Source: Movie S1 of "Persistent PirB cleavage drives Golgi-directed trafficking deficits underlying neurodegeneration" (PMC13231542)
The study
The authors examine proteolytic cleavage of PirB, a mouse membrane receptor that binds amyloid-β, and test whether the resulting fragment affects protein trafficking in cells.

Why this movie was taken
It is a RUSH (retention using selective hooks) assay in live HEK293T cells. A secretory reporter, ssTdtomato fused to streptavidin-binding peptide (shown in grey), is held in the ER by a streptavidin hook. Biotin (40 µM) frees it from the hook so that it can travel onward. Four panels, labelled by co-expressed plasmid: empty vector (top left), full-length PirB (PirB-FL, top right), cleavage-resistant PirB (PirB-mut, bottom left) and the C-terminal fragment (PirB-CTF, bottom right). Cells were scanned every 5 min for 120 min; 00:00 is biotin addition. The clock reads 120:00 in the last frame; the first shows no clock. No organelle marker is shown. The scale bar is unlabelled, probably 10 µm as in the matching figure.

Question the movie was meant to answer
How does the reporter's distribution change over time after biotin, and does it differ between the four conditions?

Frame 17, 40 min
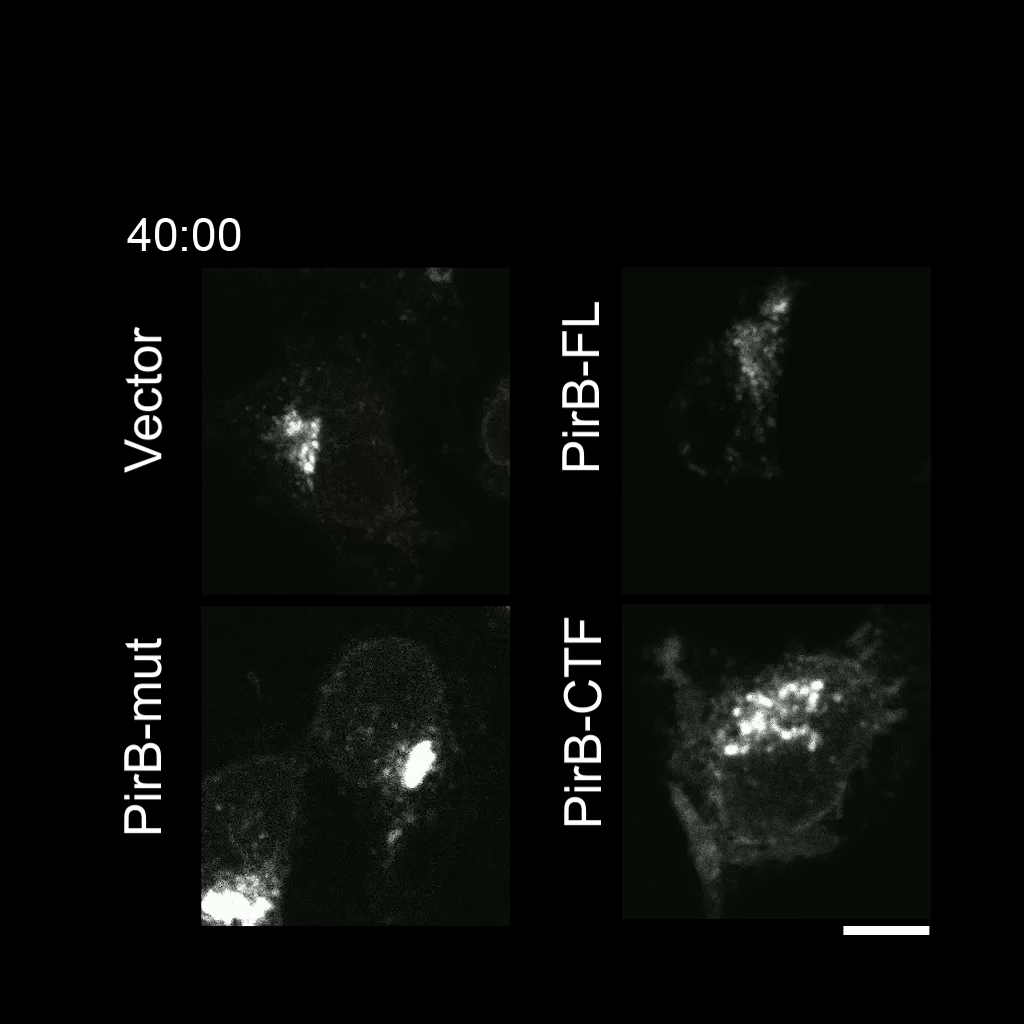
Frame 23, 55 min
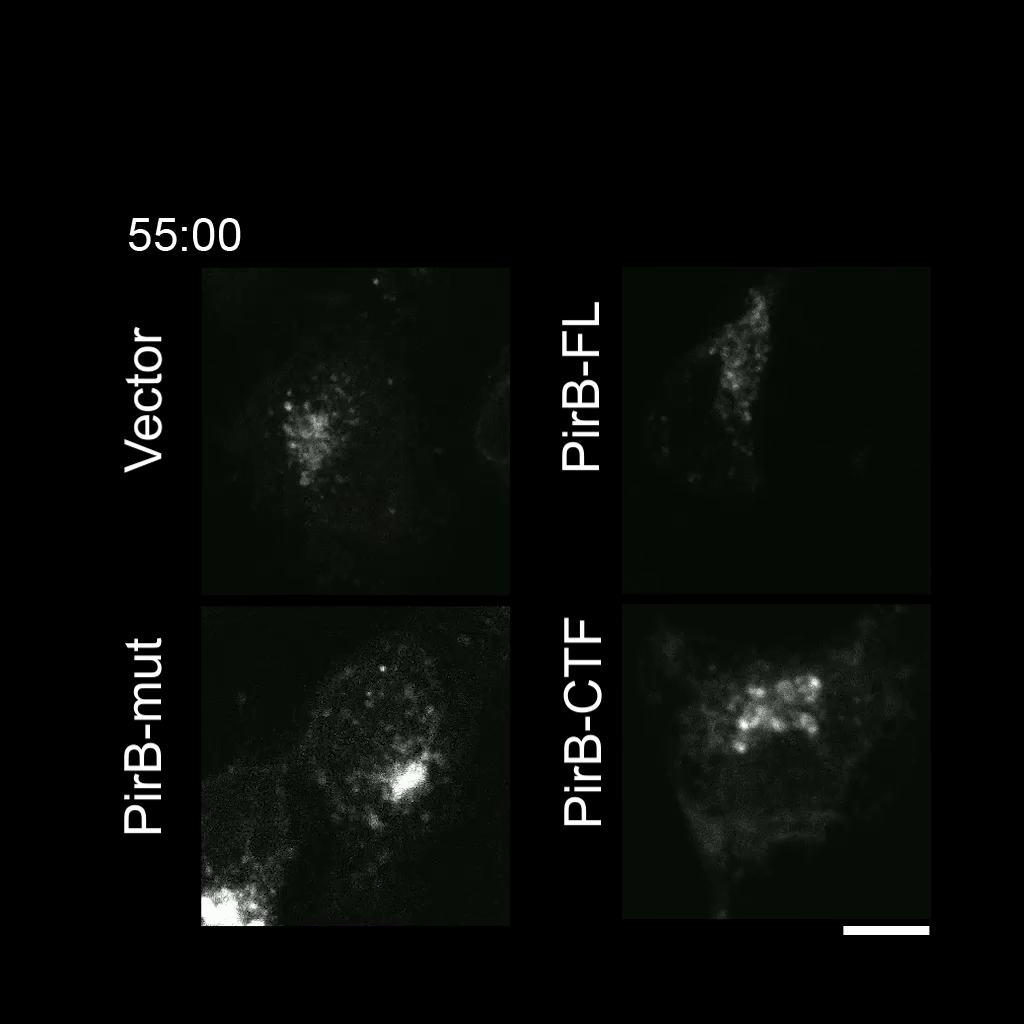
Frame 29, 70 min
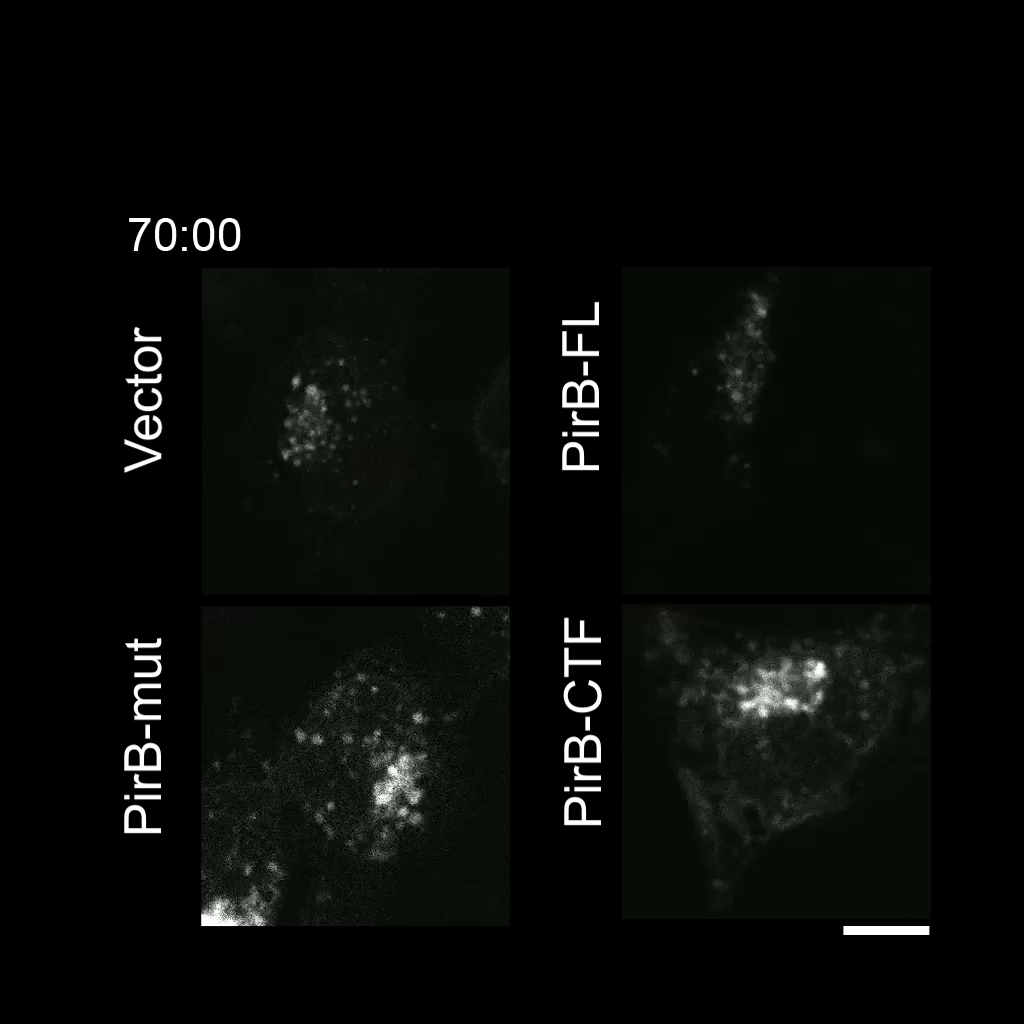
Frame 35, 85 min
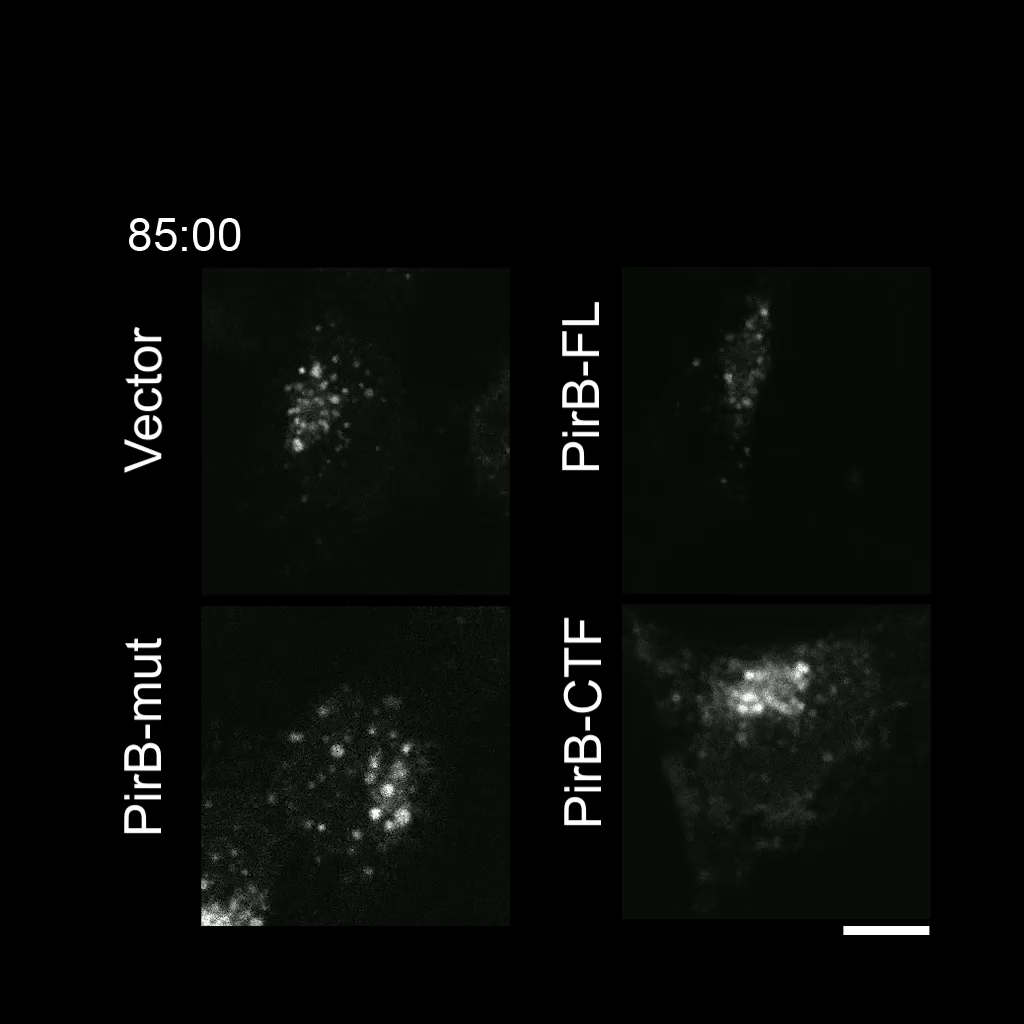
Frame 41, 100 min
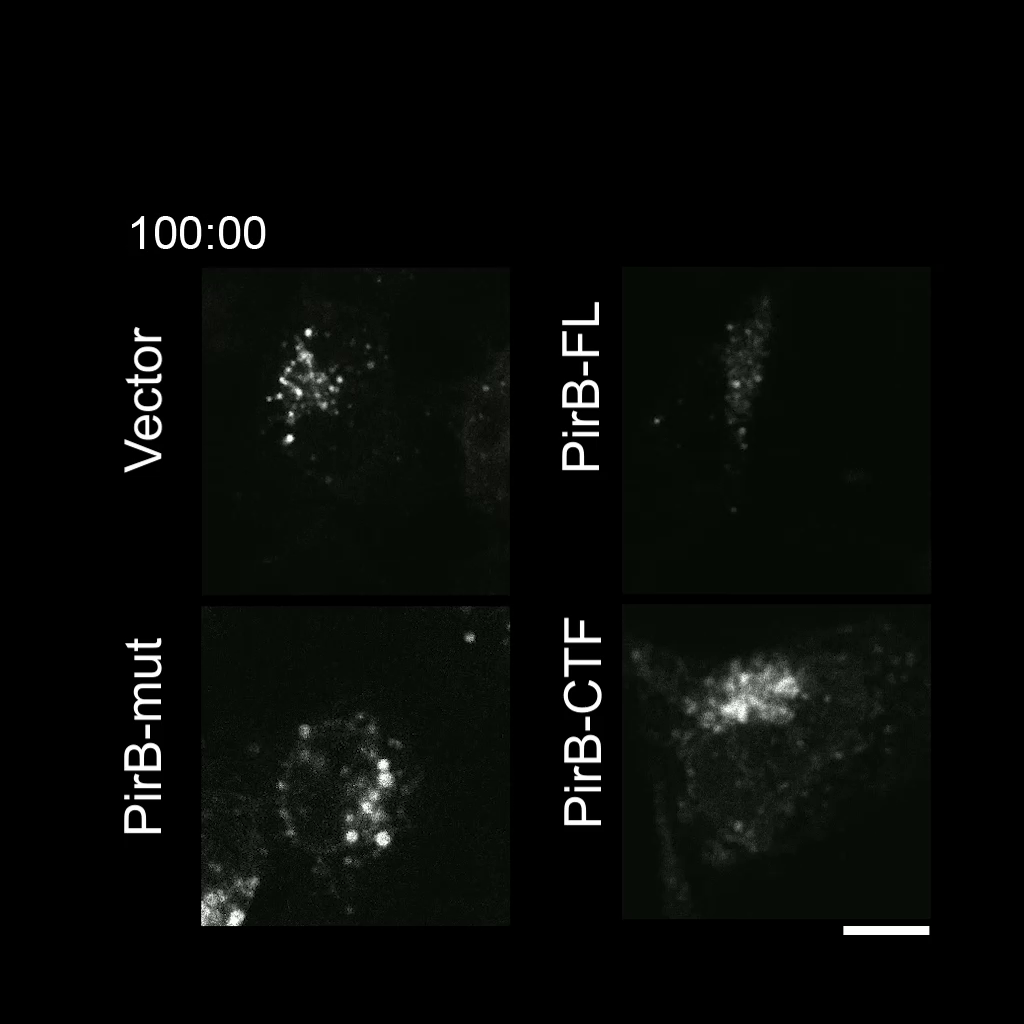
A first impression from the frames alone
The lasting PirB-CTF cluster changes architecture: an open frame of chains fills in and becomes a compact, granular mass. Seen: at 40 to 55 min, coarse chains run along two sides of a dimmer interior. By 70 to 80 min the interior is filling, and at 95 to 120 min the cluster is a compact, grainy mass with small round bodies at its edge. The notes treat it as one persistent, probable Golgi. Inference: cargo may instead move from Golgi ribbon elements into TGN or pericentrosomal endosomes inside the ribbon, or the Golgi may be compacting or vesiculating. Cargo held near the nucleus would then not be the same as cargo held in the Golgi, and the block could lie after the Golgi. Axial shift or cell rounding could also make the cluster look more compact.

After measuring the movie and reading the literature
Trapped cargo cluster tightens in one cell
In one of two cells making the PirB fragment, secretory cargo held beside the nucleus goes from an open frame of bright chains to a smaller, evenly filled clump over about 80 minutes, but the second cell never has an open frame, and the movie has no organelle marker or depth information to show why.

The tests that would decide what this change means, organelle markers and a z-stack, cannot be run on these files, and the one repeat available is negative: an open frame that fills in is seen in 1 of 2 PirB-CTF cells without GAT.

In the Movie S1 cell the first reader's description holds. At 40-55 min two beaded chains border a dim interior; by 80-100 min the gap is partly filled; by 110-120 min the cluster is a small, even clump. The valley between chains shallows from 0.51 to 0.33 (80 min), 0.24 (100) and 0.12-0.15 (110-120), and the chains draw closer. A second version of the measure agrees but is weaker before 110 min. Area falls from 70 to 46 um2 by 80 min and 37 by 120, while the cluster's share of cell signal is flat from 45 min. Two cruder ratios of inner to outer brightness show no trend, and fine contrast falls, so 'fills and tightens' is better supported than 'becomes granular'.

The optical section was not stable. Signal drops by 31% in one interval at 40-45 min, and at 105-110 min the cluster brightens by nearly half as the nuclear outline appears and the cell begins to round. The most striking filling falls on that second step. Between the steps the change is gradual at near-constant cell footprint, and synthetic blur enlarges rather than shrinks the cluster, but a moving slice through a ribbon remains possible.

The Movie S3 PirB-CTF cell shortens and loses contrast, but its valley is flat at 0.08-0.15 and its area barely falls. In the six other clusters measured, vector, FL, mut and CTF+GAT, fine contrast rises as cargo separates into bodies, clearly in most and weakly in one GAT cluster; clipping affects this comparison. With one or two cells per condition, no cause can be assigned to the fragment.

The most likely reading is one Golgi/TGN complex contracting around cargo it still holds, with section change added. Cargo moving to TGN or endosomes within the ribbon is a live but weaker rival: in the nearest opened paper, synchronised cargo is at the trans side by about 25 min and waits at the TGN (PMC12508209).

The source paper shows this cell in Fig. 3d and plots only total Golgi fluorescence, with no RUSH cargo marker described; its sketch already places the block after the Golgi. What is left as new is a small description of one cell, and a caution that juxtanuclear cargo is not proof of cargo in cisternae.

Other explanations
1) Mostly optical: drift or a different slice through a 3D ribbon (about 30%). For: no z-stack described for RUSH; jumps at 40-45 and 105-110 min; nuclear outline appears at 110; frame absent in the second cell. Against: progressive trend between jumps; simple blur does not shrink the area. A moving section is not excluded.
2) Cargo moves from ribbon cisternae into TGN or pericentrosomal endosomes inside the ribbon (about 20%). For: valley shallows before rounding; cis-to-TGN movement and waiting there are established in HeLa (PMC12508209). Against: there it is mainly trans by about 25 min after release, earlier than the 55-100 min change here; second cell shows no filling; no marker.
3) Golgi vesiculation (about 5%). For: round bodies at the edge. Against: fine contrast falls in 2 of 2 CTF cells, but rises from 40 to 120 min in vector S1 (0.22 -> 0.43), FL (0.19 -> 0.29), mut (0.13 -> 0.30), vector S3 (0.19 -> 0.29), and CTF+GAT (0.15 -> 0.20 and 0.22 -> 0.34). Caveat: clipping lowers this measure (mut 51% clipped at 40 min; S3 CTF 11-18% late).
4) Bleaching or display scaling cannot change geometry; clipping can exaggerate evenness.

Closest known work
PMC13231542 (source, opened): same cell shown, retention plotted; architecture not measured.
Nearest other paper: PMC12508209 (opened, passages): synchronised cargo moves cis to TGN and accumulates there before rate-limiting exit. Same: late cargo held at the Golgi area. Differs: HeLa, ministacks with markers and EM, no fragment.
PMC12237403 (opened, passages): cargo-dependent residence time, up to 3.4 h for a truncated cargo; no ribbon compaction in the passages read.
PMC13408501 (opened, passages): GPI-AP passes from TGN to Golgi-associated recycling endosomes that expand; VSVG and TNF do not. Model for rival 2.
PMC7290758 (abstract only): Golgi compactness varies with the cell cycle.
Left as new: only a measured 80 min change from frame to compact mass in one cargo-retaining cell.

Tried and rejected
Inner/outer and core/rim ratios found no trend; the regions follow the chains or shrink with them, so they are weak tests, but they do not support filling. A check's S1 numbers segmented the scale bar and are discarded; its S3 cell areas fail as the cell dims. A check's S1 vector values from 50 min and S3 vector value at 90 min were segmentation failures; a check repeats these panels with corrected boxes. A check crashed. Positive control for the valley measure: the upper-right CTF+GAT cluster, seen as a ring at 60-80 min, scores 0.33-0.39 against 0.03-0.04 at 40-50. The measure is also raised by scattered bodies (vector S1 0.71 at 100 min), so it is specific only in a single connected cluster. S1 mut at 120 min is a fragment of the scattered bodies. Simple blur, bleaching and rounding alone were rejected as full explanations for 40-100 min; a moving section was not. My earlier statement that both CTF+GAT clusters break into round bodies is narrowed: clear in the upper-right one, weak in the main one.

